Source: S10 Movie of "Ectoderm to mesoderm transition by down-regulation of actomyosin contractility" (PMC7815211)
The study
The authors compare ectoderm and mesoderm from early Xenopus gastrulae, as single cells and as pieces of tissue, and test how regulators of the Rho-Rock-myosin pathway affect their behaviour.

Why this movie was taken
It is part of a tissue assay on fibronectin. A piece of ectoderm, from an embryo injected with 75 pg mRNA for Shirin (a RhoGAP, i.e. a negative regulator of RhoA, normally enriched in mesoderm), was left to round up for about 45 minutes on a nonadhesive dish, then moved to fibronectin-coated glass and filmed with a 10x objective. Other movies in the series show untreated ectoderm and other treatments. Single panel: bright field in grey merged with Hoechst-labelled nuclei in blue (colours are stated for the first movie of the series; this one has the same display). One frame every 2.5 min; the printed clock (h:min:s) runs from 00:00:00 to 02:52:30. There is a scale bar, but its length is not stated for the movie.

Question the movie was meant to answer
How does an ectoderm explant expressing Shirin behave on fibronectin over about three hours, as a whole and at the level of its cells?

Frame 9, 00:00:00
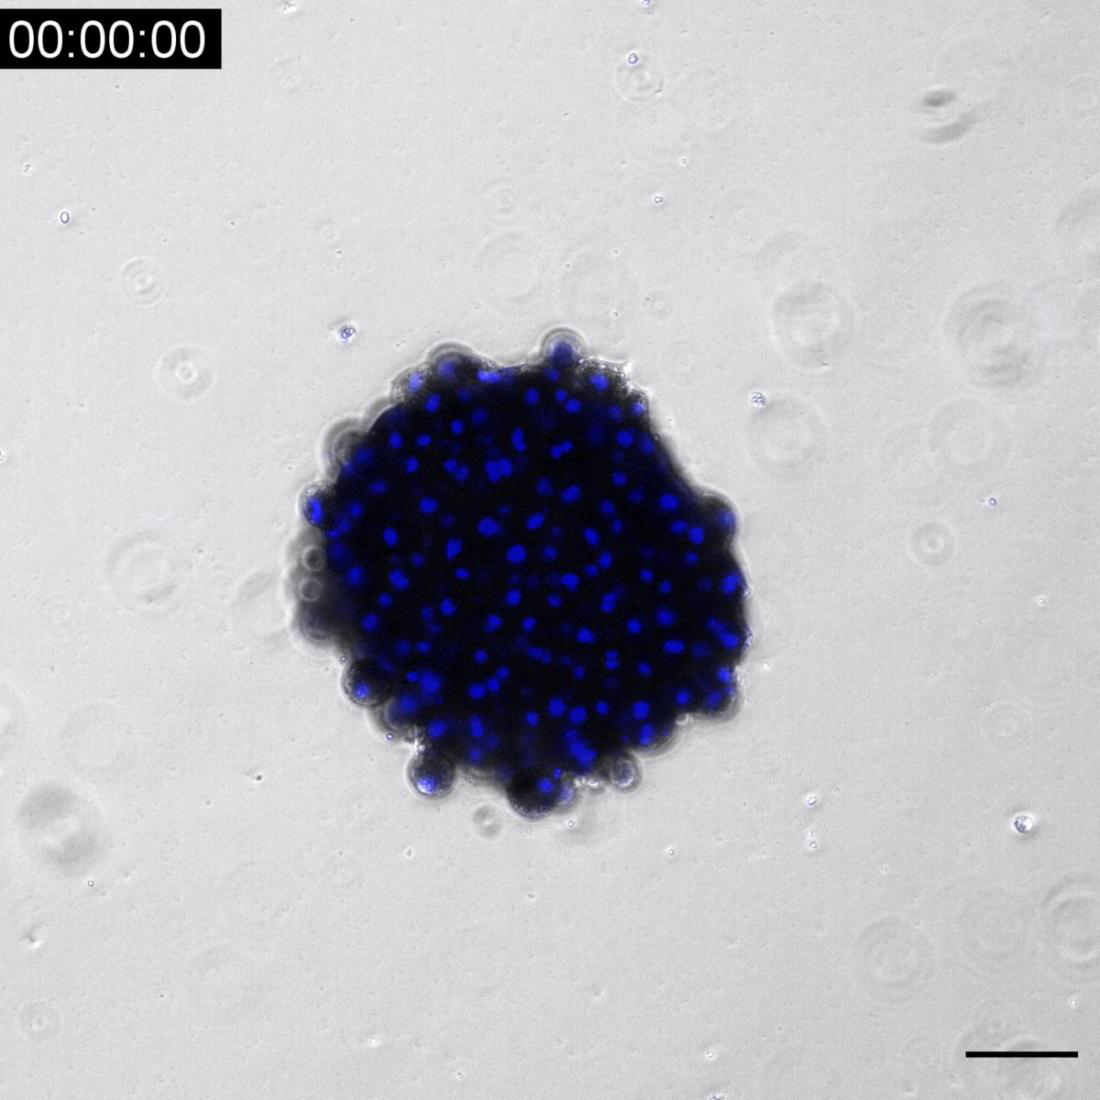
This is a piece of Xenopus gastrula ectoderm, a multilayered mass of large, yolk-filled embryonic cells held together by cadherin adhesion and by the contractile actomyosin cortex under each cell. RhoA, acting through Rock, activates myosin and so sets cortical tension, which helps a tissue round up and resist spreading. Fibronectin offers integrins a substrate to grip. In companion movies of this assay, gastrula mesoderm spreads readily on it, while untreated ectoderm stays compact. Here the ectoderm carries Shirin, a RhoGAP that should lower active RhoA. The test is whether this partial release of contractility lets the tissue spread, flatten or send out migrating cells, and whether its cells stay together.

At the start the explant is still a compact, roughly round aggregate, so thick with yolk that it blocks the transmitted light. Hoechst-labelled nuclei are scattered throughout, probably mostly those of cells nearest the glass. Around the margin, individual cells bulge as smooth domes, and a few are nearly spherical and barely attached; one flank is slightly indented. The rounding is therefore incomplete, which could reflect lowered tension or simply cells loosened by dissection. Only one short stretch of rim, at an end of the indented flank, is already thin, granular and finely pointed, so attachment may just be starting there; the rest has not begun to spread.

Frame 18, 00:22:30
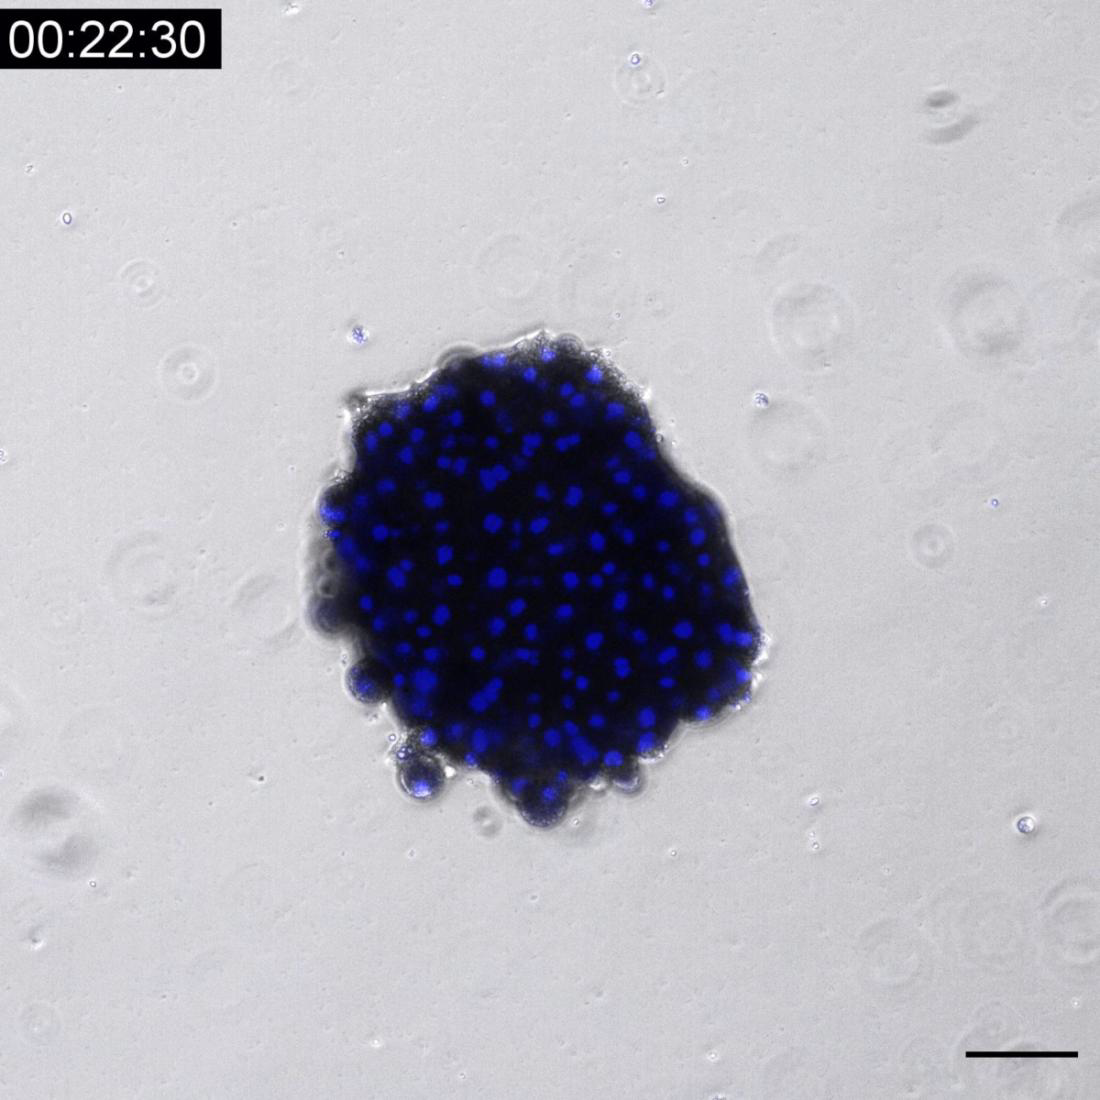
Cells at parts of the margin have begun to grip the fibronectin and spread. At both ends of the indented flank, and at a third corner between its peaked end and the far flank, smooth domes give way to thin, ragged, bright-edged fringes that end in small points; at the third corner this happens mainly between about 10 and 15 minutes. This fits integrin-based attachment and actin-driven protrusion, with rim cells pulling outward on the substrate. The outline turns from scalloped to angular, with straighter edges between the points, as if held under tension between anchored sites.

Spreading is local. The far flank still carries rounded cells, and a nearly spherical one remains attached there. The area covered does not grow, the centre stays opaque, and the interior nuclei largely keep their neighbours, so the tissue has neither flattened nor dispersed. Lowered RhoA activity under Shirin probably makes the rim easier to deform and spread: in the companion movie of untreated ectoderm the explant instead contracts into a smoother ball over this period, though that is one explant and its raised rim is out of focus.

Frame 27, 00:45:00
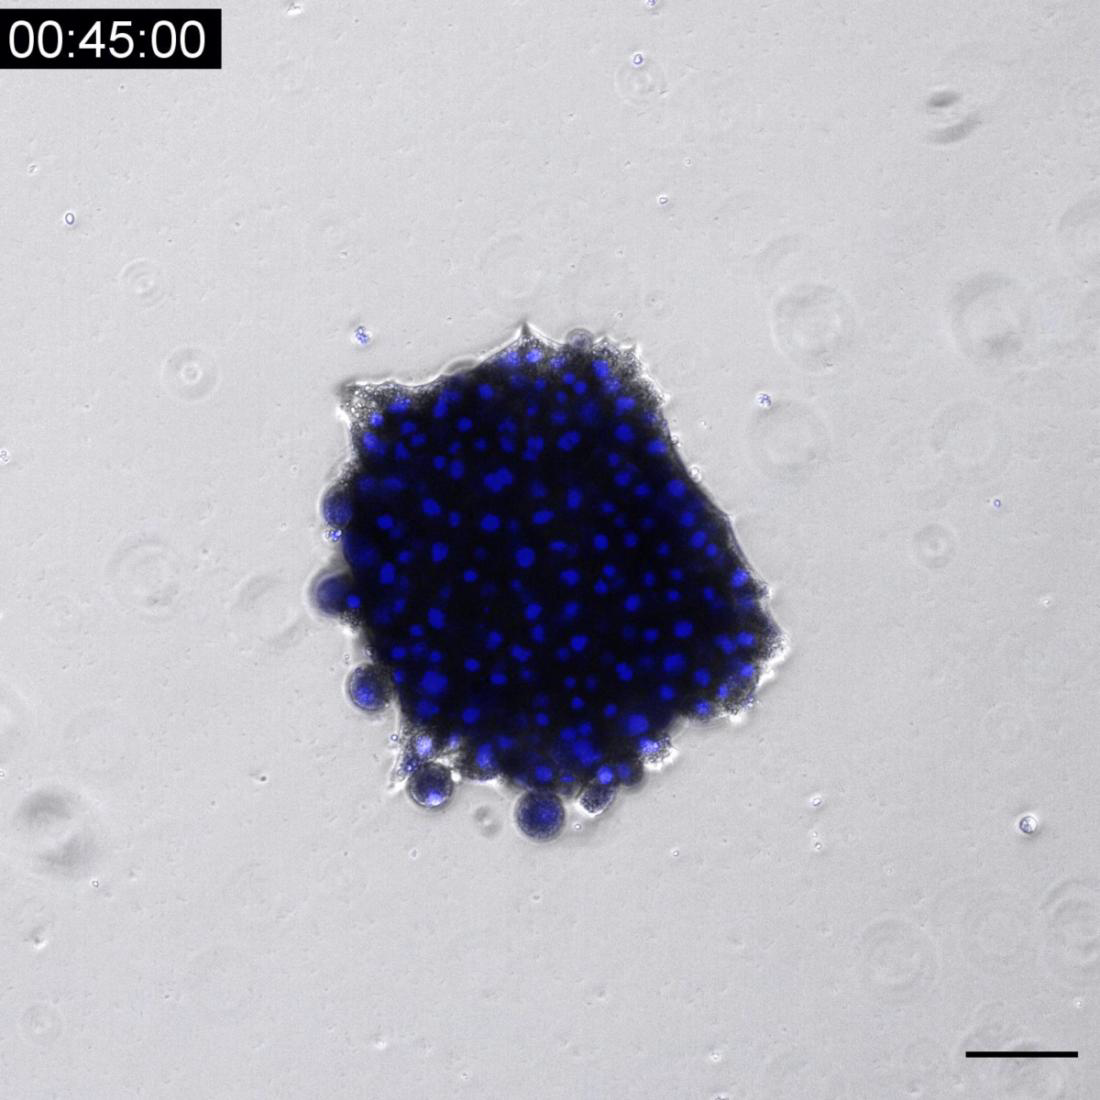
Rim cells now pull the explant outward at a few anchored sites, while the bulk of the tissue stays together. Gradually through the interval, the fringes at the corners lengthen and thin enough for light to pass, showing granular yolk; both ends of the indented flank advance, one of them drawing up into a sharp peak. The flank between them straightens, as expected of a cohesive edge pulled between adhesions. Shirin-lowered contractility probably lets rim cells yield to integrin-based traction; untreated ectoderm in the companion movie stays a smooth ball at this stage. The covered area has nevertheless barely changed.

Other marginal cells do the opposite. On the far flank and the margin next to it, blurred bulges resolve by about 35 to 40 minutes into distinct spheres joined to the mass by narrow contacts. They have probably lost much of their adhesion to neighbours or been left behind as the edge reshaped; damage from dissection is also possible. Near one of these spheres, a small rim cell pushes a blunt, granular protrusion onto the substrate from about 00:37, so rounded and spreading cells sit almost side by side. No cell visibly migrates away, and the opaque centre shows that the tissue remains multilayered.

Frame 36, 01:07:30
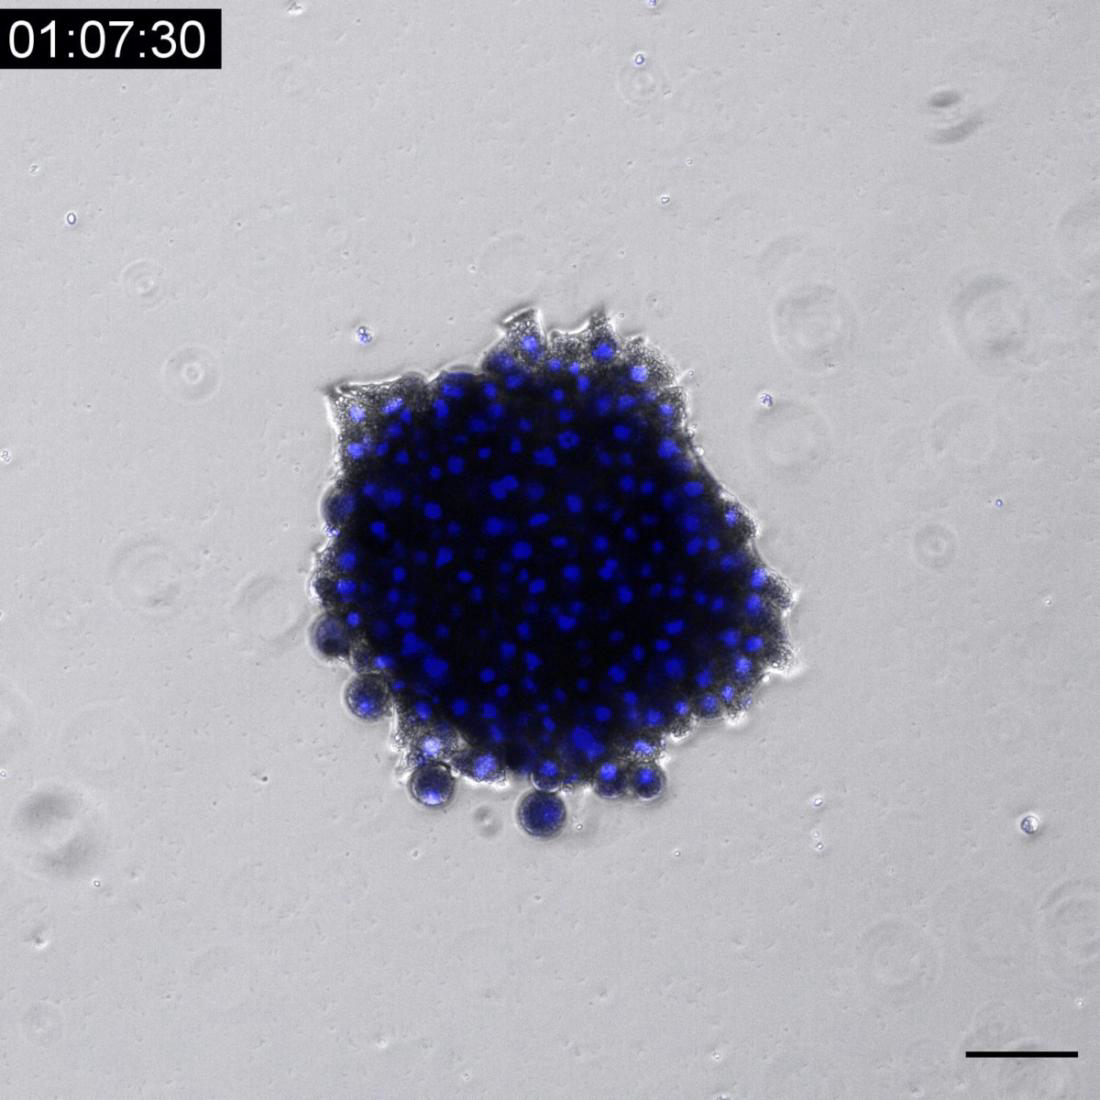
Spreading has moved from a few corners to most of the rim, with more marginal cells gripping the fibronectin for themselves. The long indented flank, straight and smooth at 45 minutes, breaks into small cell-sized points from about 55 minutes. Around its peaked end, cells stretch out side by side into separate, flared protrusions with concave gaps between them. Rim nuclei now shine through thin, granular cytoplasm, so whole cell bodies, not just protrusions, are flattening or moving out of the thick mass.

Cells still advance attached to their neighbours, and interior nuclei largely keep their arrangement. Probably Shirin-lowered cortical tension lets rim cells deform individually while cadherin contacts hold.

Grip is not yet stable everywhere. The small rim cell that had pushed out a blunt protrusion withdraws it by about 00:47 to 00:50 and rounds up, and a second rounded cell comes to lie beside it, so a Shirin-expressing cell can still pull itself in. On the far flank spheres persist, and one slides along the margin beside a newly spreading patch. The covered area grows by about 7% in this interval and the core stays opaque, hence multilayered.

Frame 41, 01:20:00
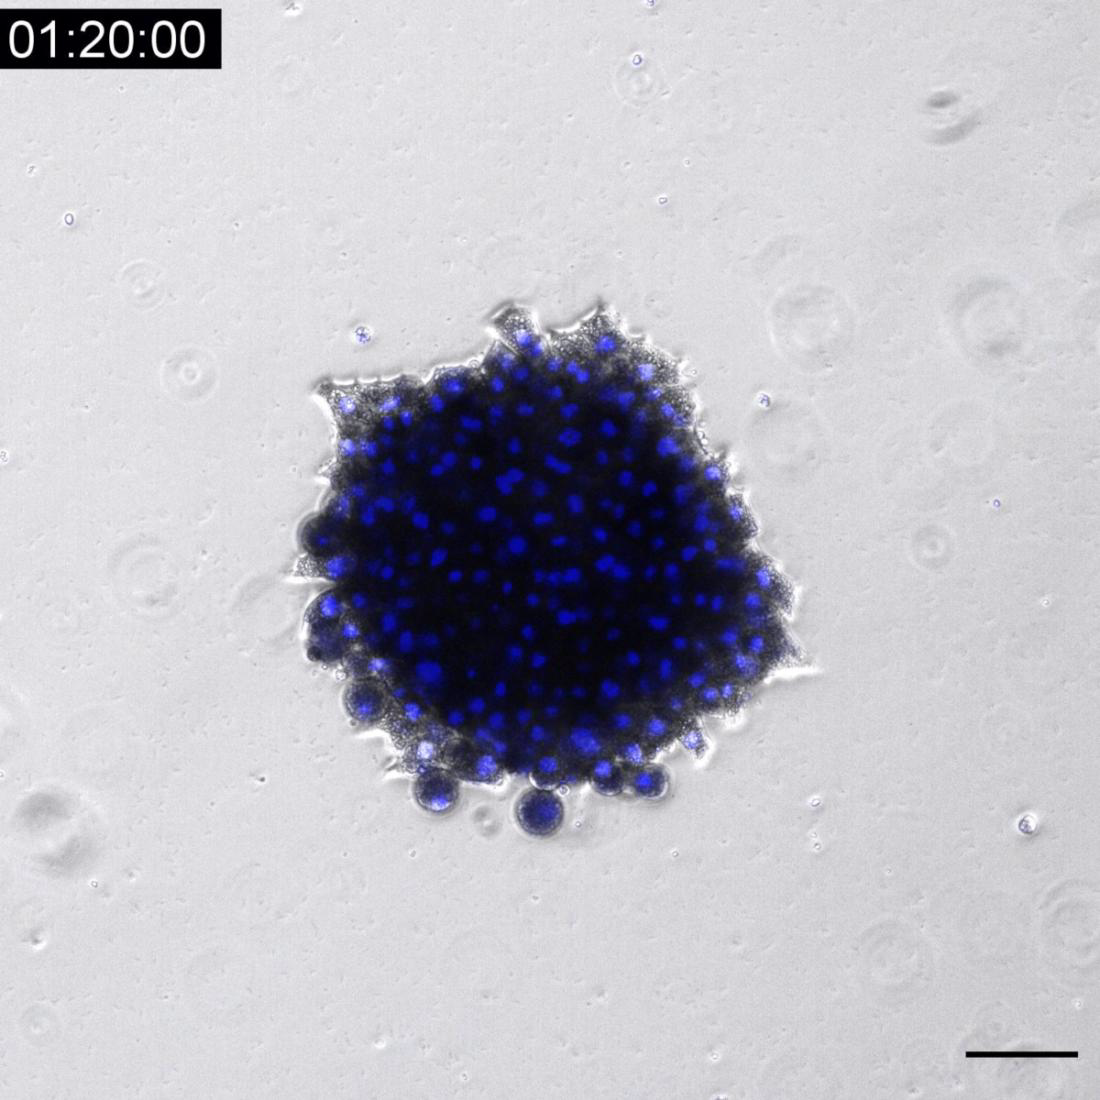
Even the flank that lagged behind is now gripping the fibronectin. Between its rounded cells, a pointed protrusion pushes out from about 01:12 and remains anchored, so this margin has not lost the ability to adhere. The corner across the explant sends out a long, thin spike by about 01:15, and a rim cell further along extends a flared, forked process by 01:20. Along the formerly straight flank, cell-sized points are more distinct and nuclei lie in thinner, granular cytoplasm, so recruitment continues cell by cell.

Each rim cell probably builds its own actin protrusion and integrin adhesions while cadherin contacts hold it to the tissue; lowered RhoA activity under Shirin may make this easier. Traction still hardly moves the mass: the outline grows mainly at its tips, interior nuclei largely keep their neighbours and the core stays opaque.

The spheres on the lower margin remain round and nearly in place, showing that contact with the explant does not ensure spreading. A rounded flank cell becomes lobed, perhaps by blebbing, though damage is possible.

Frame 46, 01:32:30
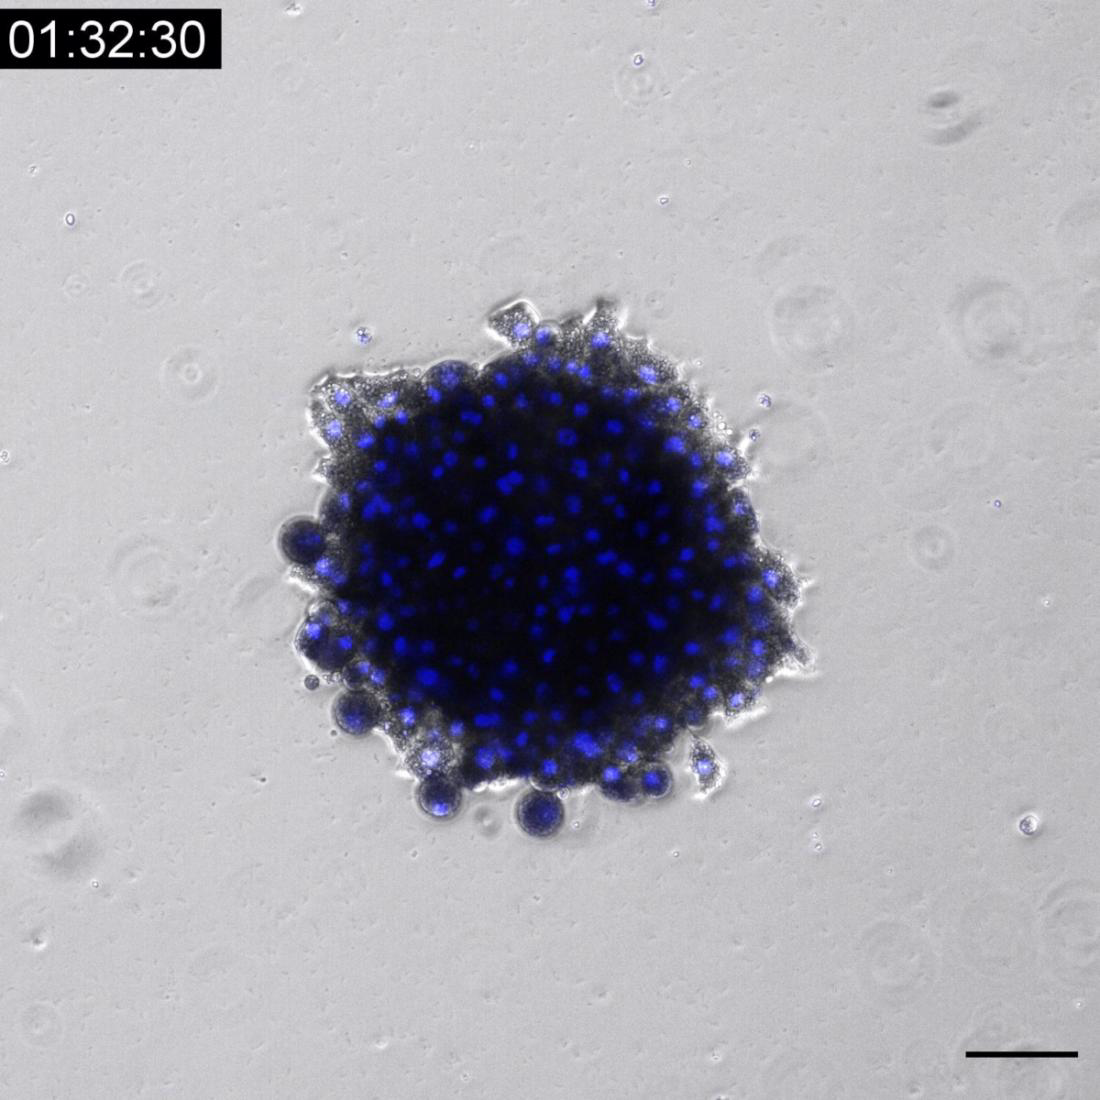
A rim cell is now pulling itself out of the explant, the first here to nearly separate while spread on the fibronectin. The cell that had forked by 01:20 lengthens outward until about 01:30, its nucleus moving out with it. By 01:32:30 it is shorter and broader, with at most a slender link behind it. Integrin traction at its front has probably overcome its cadherin contacts, and its trailing link then thinned or gave way. Lowered RhoA activity may ease this, but one cell does not show that cohesion is generally lost.

Elsewhere, neighbours spread together: beyond the indented flank, the pointed corner broadens into a ragged sheet with several nuclei in thin cytoplasm. Across the explant, the long spike shortens into a hooked process, so protrusions turn over. On the opposite flank, a rounded cell bulges further out, and a small sphere now lies free beside the lobed cell, possibly a shed bleb or a fragment from damage. The core remains thick.

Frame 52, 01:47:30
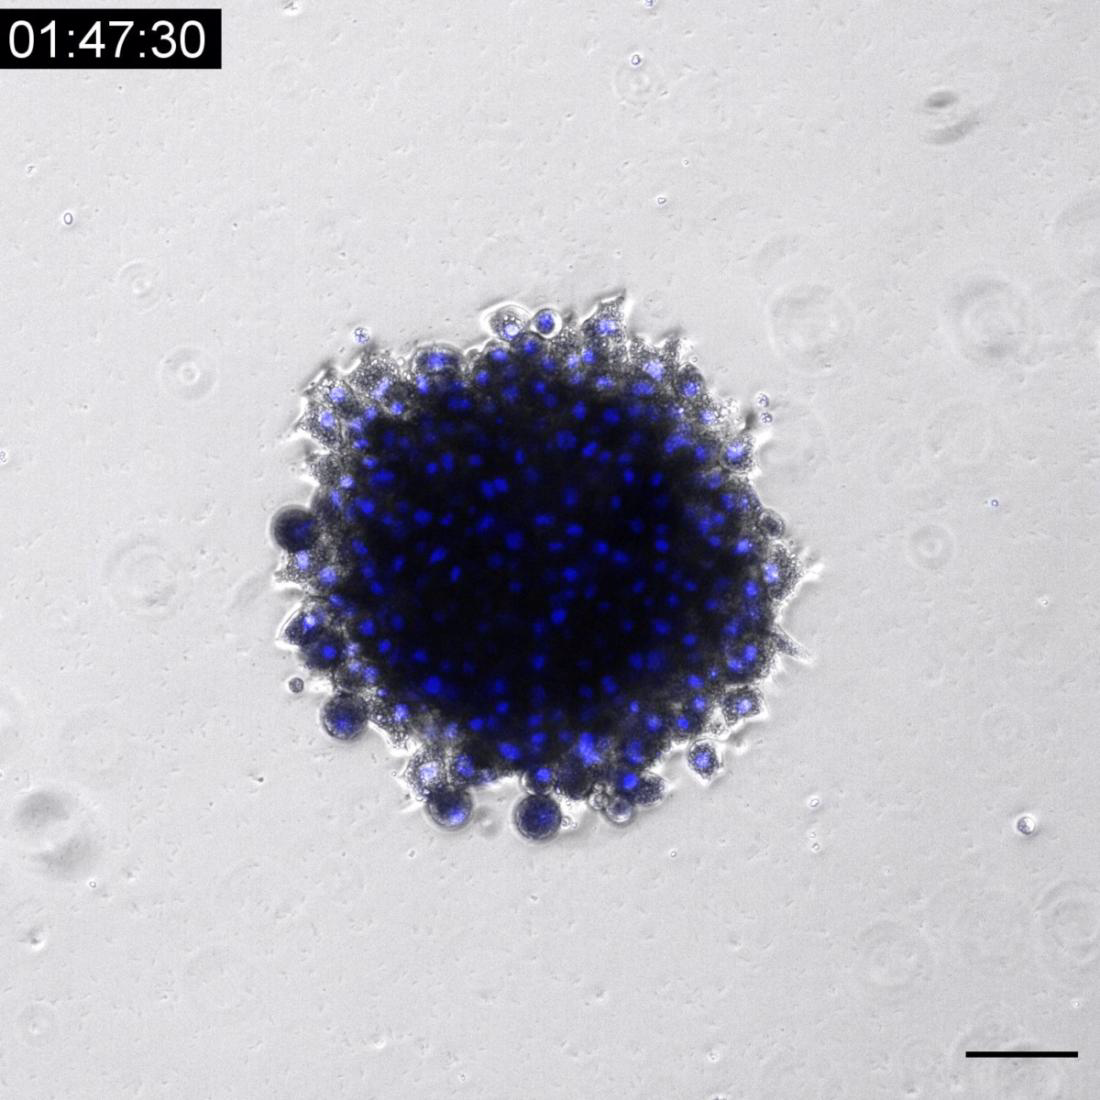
The explant's rim is loosening into individually spreading cells. At the corner beyond the indented flank, the concave edge that had been stretched between anchored sites breaks into separate points by 01:47:30 as its cells advance onto the fibronectin. Gaps open between these cells, and similar notches appear along the neighbouring rim. At the peaked end, a round, bright-rimmed cell also works loose beside a fan-shaped leading cell. Each spreading cell probably now pulls through its own integrin adhesions, with less contact between neighbours, as Shirin-lowered tension could favour. The band of thin, granular cytoplasm widens around the thick core, and the explant now covers about 30% more area than at the start.

The nearly detached cell does not migrate away: it broadens back toward the rim around 01:42:30, then becomes more compact beside it, so its separation was not an escape. Beside the paired rounded cells, a cluster of small spheres appears between 01:45 and 01:47:30 while a nucleus of the pair stays in place, so this is probably blebbing or shedding of cytoplasm, with damage possible. The pair's outer side shows a pointed, bright edge. On the lagging flank, the lobed cell also gains a pointed edge, so some rounded cells can still spread.

